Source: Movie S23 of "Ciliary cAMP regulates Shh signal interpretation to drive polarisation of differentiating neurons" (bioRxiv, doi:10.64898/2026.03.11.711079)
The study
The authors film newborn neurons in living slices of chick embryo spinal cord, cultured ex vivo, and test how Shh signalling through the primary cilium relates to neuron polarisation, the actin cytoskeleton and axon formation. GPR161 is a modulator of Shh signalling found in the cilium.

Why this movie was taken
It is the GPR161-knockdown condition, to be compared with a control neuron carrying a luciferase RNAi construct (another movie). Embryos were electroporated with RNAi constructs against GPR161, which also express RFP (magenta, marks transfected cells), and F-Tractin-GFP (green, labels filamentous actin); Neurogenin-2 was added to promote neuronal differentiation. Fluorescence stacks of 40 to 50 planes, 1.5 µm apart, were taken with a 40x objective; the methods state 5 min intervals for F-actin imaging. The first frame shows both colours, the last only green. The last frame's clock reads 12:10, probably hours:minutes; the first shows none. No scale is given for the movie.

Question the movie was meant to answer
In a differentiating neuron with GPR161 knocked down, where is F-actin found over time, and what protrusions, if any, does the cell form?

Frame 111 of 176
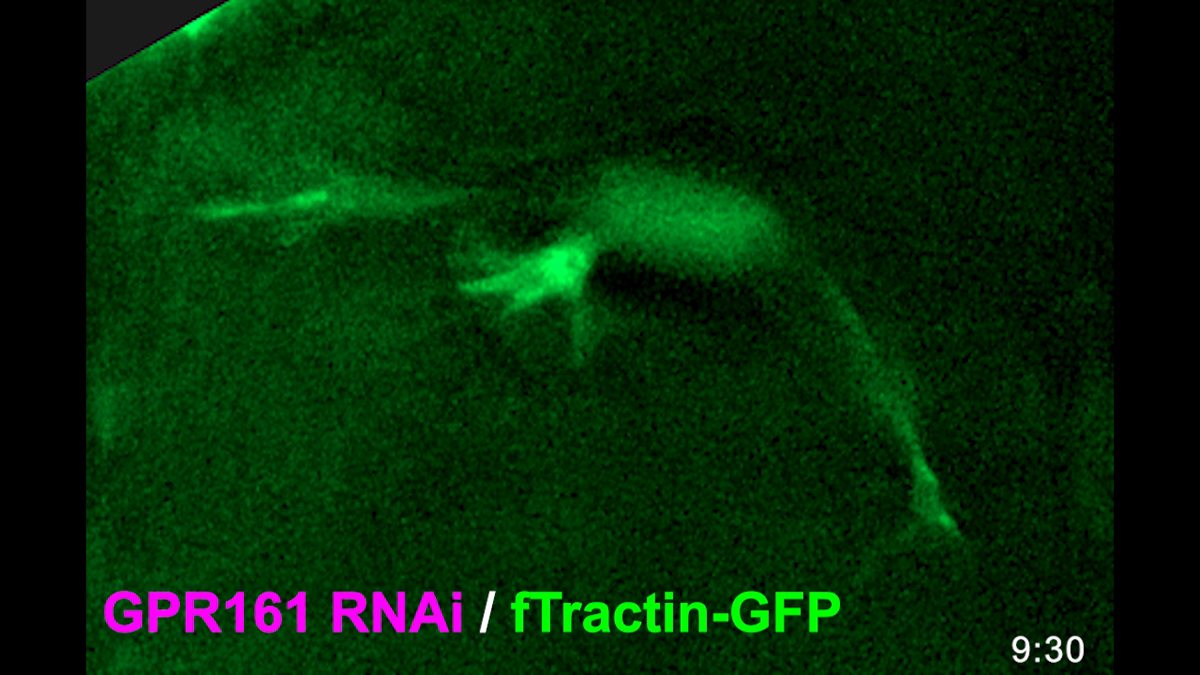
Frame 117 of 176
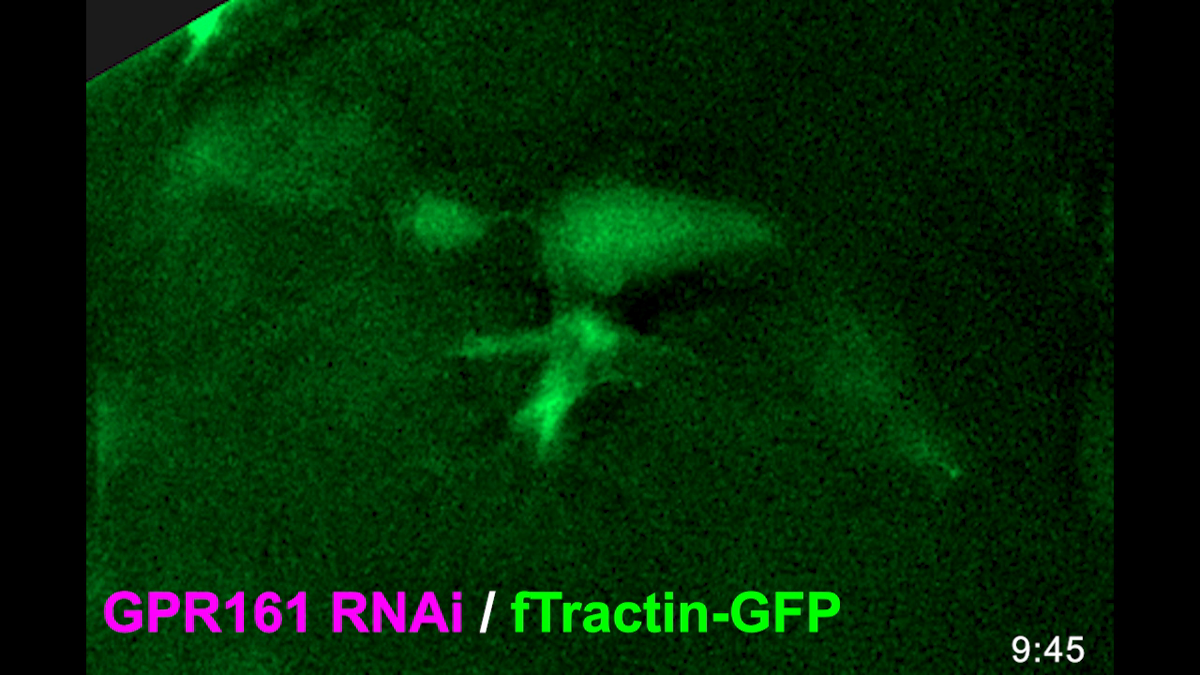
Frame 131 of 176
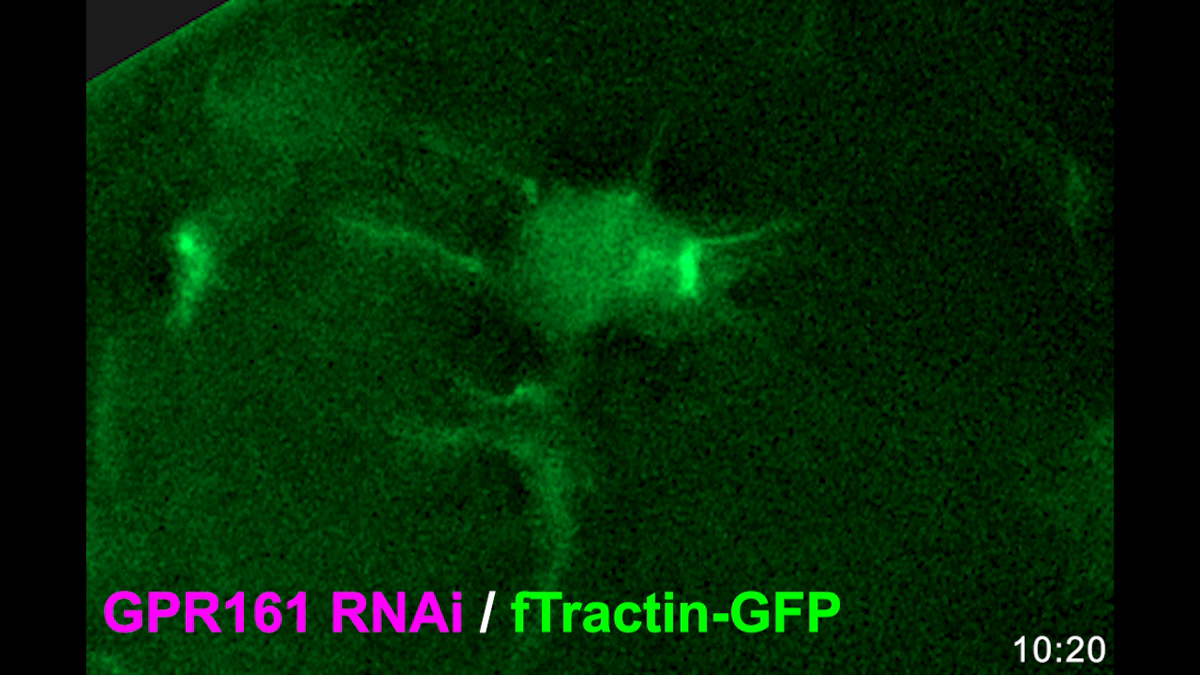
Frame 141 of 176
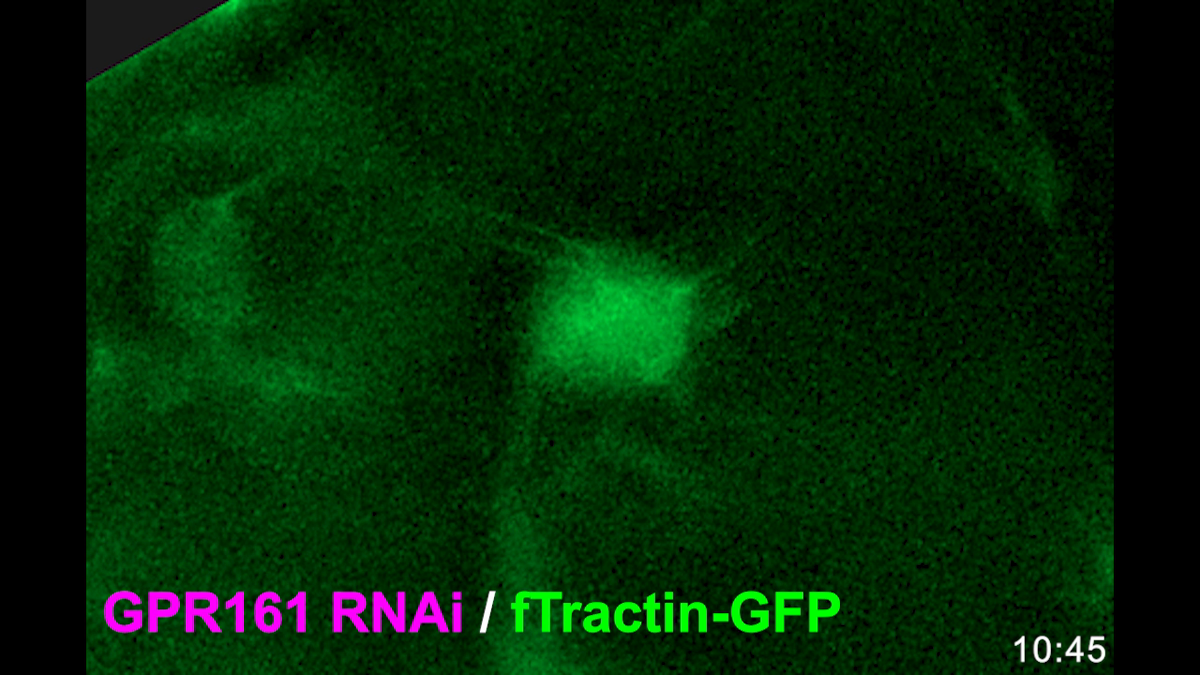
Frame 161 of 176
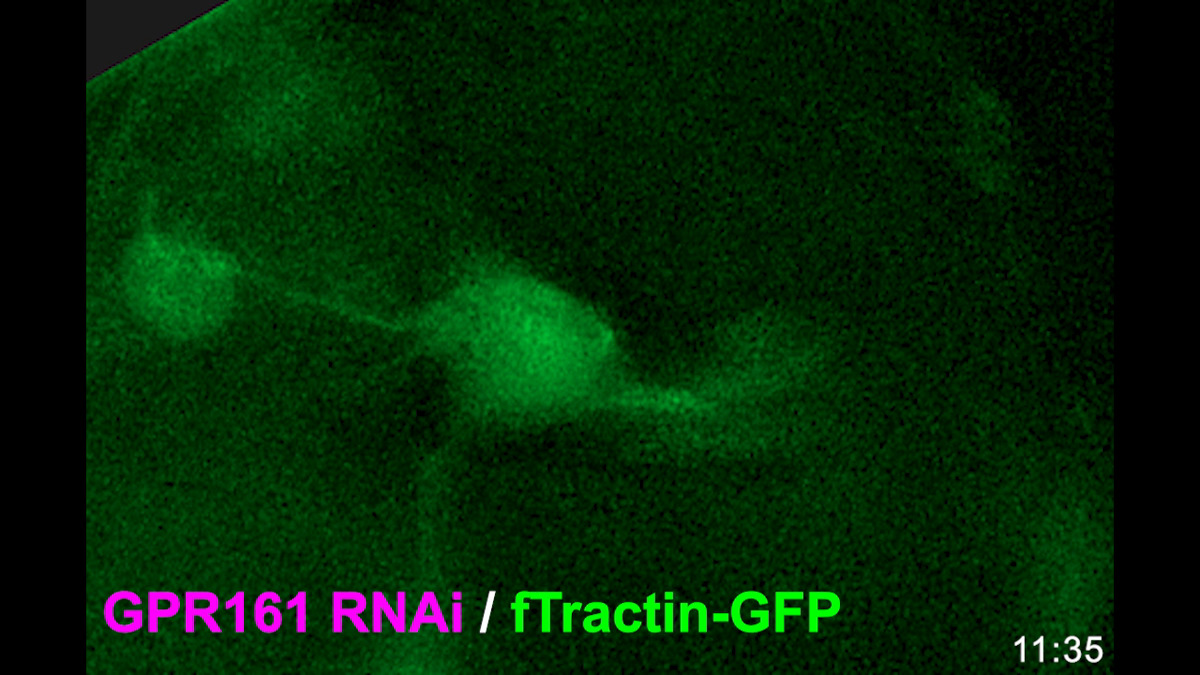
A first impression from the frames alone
The most persistent late process is among the poorest in F-actin: it may be a consolidated axon that F-Tractin under-reports. Seen: the flank outgrowth begins as the brightest F-actin hub (9:25 to 9:45), then dims. By 10:40 to 11:35 it is a smooth, unbranched, dim shaft joined to the soma and moving with it, while brighter protrusions come and go in minutes. It is traceable to about 11:55. Established: growth cones and filopodia are richer in F-actin than a consolidated, microtubule-filled shaft. Inference: F-actin brightness may mark exploration rather than success, so a scan for bright processes would call this cell unstable although its quiet process might be an axon whose growth cone left the field. This challenges a simple reading that knockdown prevents axon formation. The late loss near the soma could be defocus or true withdrawal.

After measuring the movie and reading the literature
Dim late nerve-cell outgrowth outlasts some brighter ones
In one filmed knockdown nerve cell, an outgrowth that starts as a bright actin tuft becomes a dim stalk still faintly visible about two and a half hours later, but whether it became an axon was not tested, and similar dim stalks elsewhere both survive and collapse.

What cannot be tested comes first. The movie has no late RFP or membrane signal, no microtubule marker and no view of the tip, so whether this outgrowth became an axon is unknown. All that follows concerns one process of one cell.

The core observation holds. A flank hub appears at 9:20 and peaks at 200-250 grey levels over a background near 48. From 10:45 to 11:35 its shaft stands only 20-32 above its surroundings, while a right-hand process reaches 83 and is gone within about 35 minutes. Soma contrast is steady, so bleaching is not the cause.

Several measurements went against the first reading. The leading process lasted longer, about 3.4 h, had a bright tip, and withdrew. Its late proximal shaft (mostly 15-50) overlaps the flank shaft, and dim stretches of the control axon in S22 are at least as dim relative to the soma, so 'poorest in F-actin' is too strong. The flank process carries a branched swelling at 10:25-10:45. Its link to the soma is very faint at 9:55-10:30. Drift contributes to its movement. Its contrast halves by 11:40, and its fate is unresolved.

The interpretation has two parts. Under-reporting by F-Tractin is supported by analogy: in one SAG-treated cell (S25), 4 of 4 frames give a shaft-to-tip ratio of 0.17-0.30 in membrane but 0.08-0.13 in F-Tractin (display-scaled). It is not tested in the knockdown cell. That dimness marks a consolidated axon is not supported: of five dim-shafted projections with a visible fate, three controls persisted (S15, S22, S24) and two withdrew (S25; the leading process here).

Figs 5A' and S6A' show this cell, arrow the hub at 9:25 and 10:00 as aggregation in an unstable projection, and stop at 10:00. The text reports rapid collapse and no dynamic shaft accumulations in 18/19 cells. The movie alone shows that one arrowed projection remained visible about 1.75 h more. This is a mild caution about one example, not about the population; the paper itself lists misoriented axons in 18/110 cells.

That growth cones are richer in F-actin than shafts is established knowledge. The nearest paper opened, PMC5690639, warns about F-actin probes in neurons but not about this. Actin waves are described in abstracts not opened. The ordinary explanation is sufficient; a membrane recording in a larger field after 10:00 would settle the rest.

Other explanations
Fate after 11:40 (exclusive):
A. It persists, hidden by low F-Tractin signal or depth: about 45%. For: faint edge signal and stub; S22 gaps in a living axon. Against: shaft contrast falls to 15 at 11:40; soma sharpness dropped from 0.08-0.10 to about 0.05 by 10:55 and not further at 11:40, so soma defocus does not explain this step. A true, stable axon is a subset, about 15%.
B. It withdraws: about 40%. For: contrast 30 to about 15; S25 and the leading process as precedents. Against: no retracting tip or bulb is seen.
C. The distal part or edge patch belongs to another cell: about 15%. For: weak link at 9:55-10:30, wide patch at the edge. Against: from 10:40 the shaft runs into the soma and the patch shifts left with it, though drift contributes.
D. Bleaching or display rescaling as cause of the dimming: under 5%; soma contrast constant.

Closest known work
Nearest paper opened: PMC5690639 (passages). Same: F-actin probes including F-tractin in neurons must be read with care. Differs: it tests effects on neuron shape in hippocampal culture, not shaft brightness or lifetime.
Abstracts only, not opened:
- PMC5575062: stable axonal microtubules versus dynamic growth-cone F-actin; same principle, no GPR161.
- PMC4805541, PMC5741660: actin waves travel to the neurite tip; may match the distally displaced swelling.
- PMC13538037: soma-initiated actin oscillations and axon selection.
- PMC7252506: cilium remodelling in chick newborn neurons.
- A GPR161/neuron/axon search gave no match.
Left as new: only that this published example cell, after the last printed panel, keeps one arrowed projection visible for about 1.75 h more. The principle is not new.

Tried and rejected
- Ridge tracking after 11:55 locks onto another object at x about 300-320; not used.
- Phase correlation for drift gave implausible near-zero shifts; discarded. Centroid tracking of two neighbours is rough and they disagree.
- Max-per-row kymograph mixed soma filopodia with the shaft; not relied on, so the swelling's travel rests on frames by eye.
- Bleaching/rescaling rejected.
- Soma sharpness as a defocus control falls before, not at, the shaft fade.
- RFP is not displayed after the opening time point, so it cannot be followed.
- S24 membrane display too saturated for a ratio.
- Corrected from my first draft: the S25 ratios (0.2 and 0.06) are replaced by 0.17-0.30 and 0.08-0.13 over four frames; the comparison with S22 and the leading shaft is now listed as evidence against 'poorest in F-actin'.

